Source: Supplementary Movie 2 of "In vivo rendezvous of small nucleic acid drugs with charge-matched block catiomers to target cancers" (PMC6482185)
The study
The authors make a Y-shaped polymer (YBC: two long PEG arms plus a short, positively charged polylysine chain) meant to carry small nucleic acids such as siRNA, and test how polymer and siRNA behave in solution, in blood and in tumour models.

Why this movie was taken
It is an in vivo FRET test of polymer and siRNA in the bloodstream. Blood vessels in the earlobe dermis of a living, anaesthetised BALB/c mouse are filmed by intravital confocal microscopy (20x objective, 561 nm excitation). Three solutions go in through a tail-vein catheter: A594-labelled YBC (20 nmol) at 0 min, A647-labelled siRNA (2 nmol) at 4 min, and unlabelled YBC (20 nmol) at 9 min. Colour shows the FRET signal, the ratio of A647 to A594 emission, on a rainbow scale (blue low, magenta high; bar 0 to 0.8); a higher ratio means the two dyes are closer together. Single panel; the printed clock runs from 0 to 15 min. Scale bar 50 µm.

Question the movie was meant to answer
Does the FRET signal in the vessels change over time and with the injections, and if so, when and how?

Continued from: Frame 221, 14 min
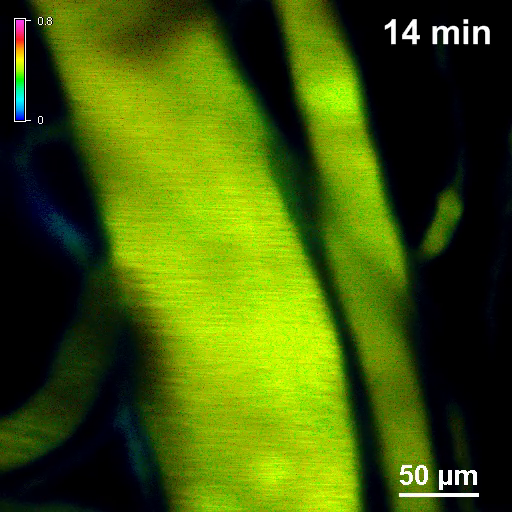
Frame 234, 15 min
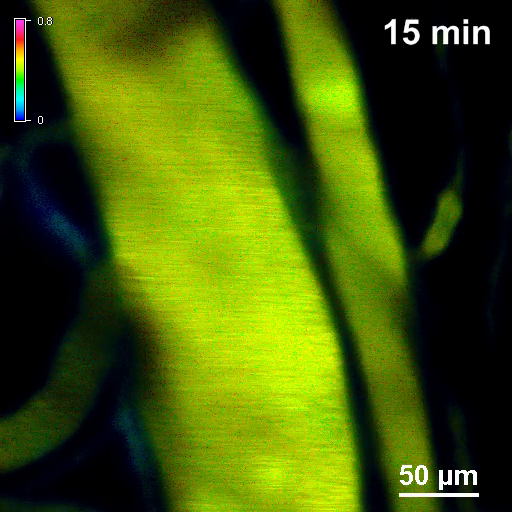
The siRNA is still drifting slowly back towards A594-YBC: the arteriole and venule gain about 0.01 in this last stretch, to roughly 0.42 and 0.44, at the same pace as in the preceding minutes. The balance is therefore slow and close to steady, but it has not reached a plateau. The short branch sits near 0.4, only slightly lower, so even this late-filling vessel now carries much the same mixed blood.

The state is probably dynamic: siRNA should keep hopping between labelled and unlabelled chains while the share held by each shifts only slightly. A fraction that cannot exchange, or direct A647 excitation, could also hold the ratio above the donor-only baseline, but neither explains the continuing rise as easily.

Both large vessels remain bright and the tissue beyond them shows no spreading signal. In the same study's recording of naked siRNA, the vessels fade into tissue haze well before ten minutes. Here, about ten minutes after the siRNA arrived, much of it still appears polymer-bound in the blood, although total siRNA loss cannot be measured from a ratio.

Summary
YBC's polylysine chain probably holds siRNA by reversible charge pairing in flowing blood, with excess polymer favouring the bound state. Blood flow delivers each injection in the order arteriole, then a venule about 120 µm wide some 12-20 s later; a short side branch follows later still. A594-YBC reaches the ear about 16 s after the clock starts, mixes by about 1 min and sets a donor-only ratio of 0.1 or less. About 12 s into the 5-min reading the arteriole jumps to 0.8, dips to about 0.5 and recovers to 0.7-0.8. The venule follows, walls before core, and reaches nearly 0.8 by 6 min. Both stay high, falling only slightly, until unlabelled YBC arrives early in the 10-min reading. The arteriole then drops within seconds to about 0.4 and on to 0.37, and the venule falls from 0.75 to about 0.44 in the same minute. This fits siRNA moving onto unlabelled chains. The venule bottoms near 0.40 in the 11-min reading; both vessels then rise together by about 0.01 per minute, reaching 0.42-0.44 at 15 min, with no clear leakage.

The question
Yes, the FRET ratio changes with the injections. It is low before siRNA (0-4 min), rises after siRNA (arteriole near the top of the scale and venule partway at 5 min) and falls after unlabelled YBC (arteriole low while venule is still high at 10 min). It then stays well above baseline, creeping upward to the end. The siRNA and competitor effects each begin a little over a minute after the scheduled injection, much of it probably catheter delay, and appear in vascular order, so delivery rather than bleaching explains the timing. The movie answers when and how the ratio changes clearly. It supports rapid binding and exchange in blood, but only partly proves them, because it films one field in one mouse and lacks controls for direct A647 excitation or a buffer injection.

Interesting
First, all three injections reach the venule as wall streams before filling its core. This suggests laminar streams from tributaries with different transit times; I am fairly confident. Gradients along each vessel mostly record the scan, so they do not give flow direction. Line-scan velocimetry with an inert dextran would test both.

Second, after the competitor the ratio rises slowly and in parallel in arteriole and venule, without levelling off by 15 min, while the short branch stays flat. Unlabelled polymer leaving the blood, letting siRNA rebind labelled chains, could explain it; so could slow mixing. The rise is real, its cause uncertain. Longer recording, varied competitor dose and lifetime FRET would help.

Third, thin vessels beside the venule stay at about 0.1 or less while the venule reaches 0.75, and a faint layer between the two large vessels takes minutes to respond. The thin vessels were dark before the first injection, so autofluorescence is unlikely. Polymer held in slow capillaries or on their walls is a better guess. An endothelial label and a late plasma tracer would test it.

